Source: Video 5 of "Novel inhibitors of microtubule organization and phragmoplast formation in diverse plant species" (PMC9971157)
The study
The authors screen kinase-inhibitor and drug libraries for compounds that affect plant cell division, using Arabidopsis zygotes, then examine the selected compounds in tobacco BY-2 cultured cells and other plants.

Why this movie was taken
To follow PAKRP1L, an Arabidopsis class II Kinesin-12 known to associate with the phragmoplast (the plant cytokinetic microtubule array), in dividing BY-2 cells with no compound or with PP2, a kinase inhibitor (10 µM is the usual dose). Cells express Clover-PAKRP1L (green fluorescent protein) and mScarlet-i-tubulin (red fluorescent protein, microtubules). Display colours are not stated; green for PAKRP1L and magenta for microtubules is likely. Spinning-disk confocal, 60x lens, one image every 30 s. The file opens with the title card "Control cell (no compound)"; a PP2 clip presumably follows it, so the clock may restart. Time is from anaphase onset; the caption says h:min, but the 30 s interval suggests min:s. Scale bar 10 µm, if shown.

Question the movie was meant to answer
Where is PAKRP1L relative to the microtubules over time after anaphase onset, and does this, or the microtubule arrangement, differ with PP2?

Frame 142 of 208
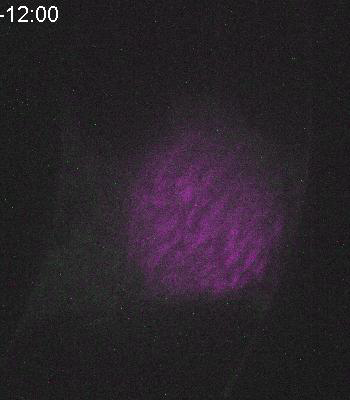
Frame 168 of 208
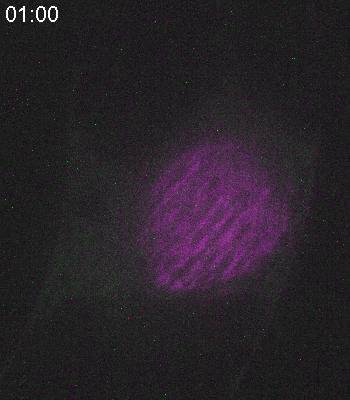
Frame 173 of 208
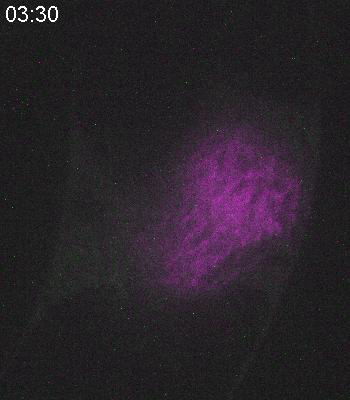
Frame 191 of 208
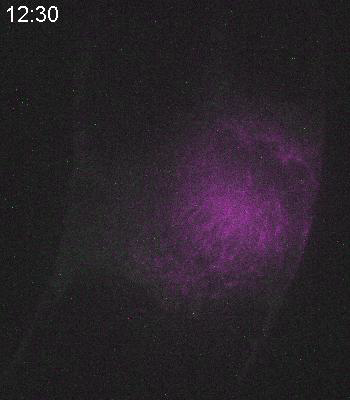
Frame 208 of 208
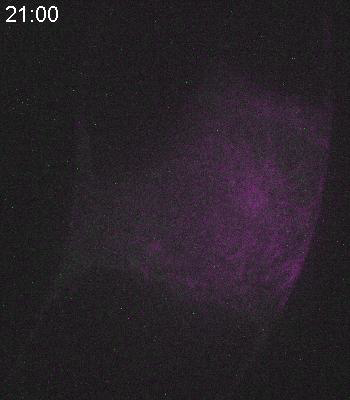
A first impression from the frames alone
With PP2, interzone microtubules compact but never gain a PAKRP1L midzone line or resolve into two halves, then disperse. Seen: mScarlet-i-tubulin condenses into a bright core by about 6:00-7:00, spreads from about 8:00 and largely fades by 18:00. No Clover-PAKRP1L line, midzone gap or pair of advancing edges appears. The control has the line by 5:00 and two halves from about 6:00. Inference: PP2 spares interzone bundling but blocks a later step that sets the midzone, such as crosslinked overlap, motor loading or plus-end alignment. Established: Arabidopsis somatic cells lacking PAKRP1 and PAKRP1L still divide, so losing this motor alone is a doubtful cause. One cell per condition, and an oblique view could blur a thin line.

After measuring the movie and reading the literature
Drug-treated plant cells never focus a division motor
In a tobacco cell treated with the kinase inhibitor PP2, the microtubules left after chromosome separation gather and fade without the motor PAKRP1L forming its usual line, as the paper already says; but in the one companion cell filmed more from the side, the microtubules first form two halves with a gap, which then closes.

First, what cannot be settled: no movie has a Z-stack, an overlap marker or a plus-end marker, and each condition has one cell per clip. The cause of the failure is therefore untested, and the direct gap measurement in Video 5 goes against my reading unless that cell is tilted.

After anaphase, a normal BY-2 cell turns its spindle remains into two facing sets of microtubules with PAKRP1L in a thin line between them. The Video 5 control does this: line at 5:00, two halves from about 6:00.

In the PP2 cell the first reader's description is largely right. Tubulin condenses to a bright core (11,500 to about 4,100 px, brightest near 6:30-8:00), then spreads and dims. No line appears: filter 2.5-3.2 against 5.8-10.2. A sharp line would have been found; a tilted, blurred or very faint one would not. The line is absent in 5 of 5 PP2 clips and present in 5 of 5 controls, four in BY-2 and one in moss; in moss the filter is confused by chloroplasts and the call is by eye.

What fails is 'never resolves into two halves'. In Video 4 the PP2 cell, nearer side view, makes two halves with a gap from 3:00 to about 9:00 (dip 0.47-0.60 at 3-7 min against 0.29-0.35 in its control), which then closes. That is 1 of 2 BY-2 cells. In Video 5 the dip is 0.01-0.03, but the core starts off-centre beside one set of chromosomes, so I infer that only one half is in focus.

The paper already says this: the gap is detected, motors do not accumulate, no proper phragmoplast forms, and bundles concentrate in the centre (Fig 3C; Fig S8; Figs 1K and S9C). The authors favour reduced kinesin-12 phosphorylation, but a phospho-mimic is also lost. The reader's doubt about motor loss alone is sound: kin-12a/b somatic cells divide, and a 2026 study finds TIO kinase loss blocks this step more often and compares it with PP2. MAP65-3 precedes PAKRP1 and holds it, so overlap failure is equally possible.

One lead: in the moss cell the kinesin spreads along the array, rather than staying off it. The Video 4 PP2 cell does not show this, and Video 5 is too weak to decide. The finding is real, ordinary and already reported.

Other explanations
(1) Oblique focal plane makes the Video 5 array look single and could blur a line: likely for the missing halves (0.7; one-sided core, halves in Video 4; no Z-stack to test). It does not explain the missing line in Videos 4, 6 and 7, nearer side view (0.1 as a full explanation). 
(2) The motor binds microtubules but is not focused (0.4 for BY-2, 0.75 for the 1 moss cell). For: in moss, green on the array rises after anaphase (100 vs 94 surround at 0:30; 132 vs 104 at 6:30) while red falls, with a fibrous texture at 3:30-7:30; in Video 5 PP2 green peaks at -3 px and tubulin at -24 px at 6-8.5 min. Against: Video 4 PP2 has almost no green excess (slope 0.02-0.03), Video 5 green excess hardly changes from before anaphase (about 5 to 6 grey levels), and display scaling differs between clips. 
(3) Loss of PAKRP1/PAKRP1L alone is sufficient (0.1): kin-12a/b somatic cells divide. 
(4) Bleaching or cell death (below 0.1): red falls only slightly over the 25 min before anaphase and the change is spatial.

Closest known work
Nearest: PMC9971157 (the source; opened passages and figures) reports the same finding; nothing of the main claim is left as new. What it does not measure, as far as read, is how long the gap lasts and how far apart the halves are (n = 1 PP2 cell here).
PMC13323771 (EMBO J 2026; opened passages): TIO kinase knockout leaves about 45% of dividing cells failing to form disk phragmoplasts from initials; the authors call PP2 'strikingly similar' and suggest PP2 may block TIO and that TIO has other targets. Same: stage of failure and the upstream-kinase reading. Differs: genetics in Arabidopsis roots. It refines the reader's 'still divide': kin-12a/b cells divide, with 29% slower expansion.
PMC6747500 (review; opened): kin12a kin12b microspore microtubules do not become bipolar; PAKRP1 midzone association is lost in MAP65-3 mutants; MAP65-3 arrives first. Differs: no drug.
PMC11074315 (opened): reduced alpha-Aurora gives diffuse MAP65-3 and a delayed phragmoplast transition. Same: a kinase focuses a midzone protein. Differs: a phragmoplast still forms.

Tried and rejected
Single-frame line detection responded to spindle fibres and single pixels; replaced by 3-frame averages and a percentile. The first control-amplitude search hit an image corner; redone. The line filter in moss PP2 gave 7-12 at several times and 8.5 before anaphase; viewing the green channel shows chloroplasts beside the array, so the number is not usable there. Diffuse green on the Video 5 PP2 core as proof of motor binding was rejected: its ratio to red before anaphase (0.12-0.16) is like that after (0.10-0.17 to 14 min). Bleaching as the cause of dispersal was rejected. Videos 1-3 and 9 were not opened because they lack the kinesin marker.

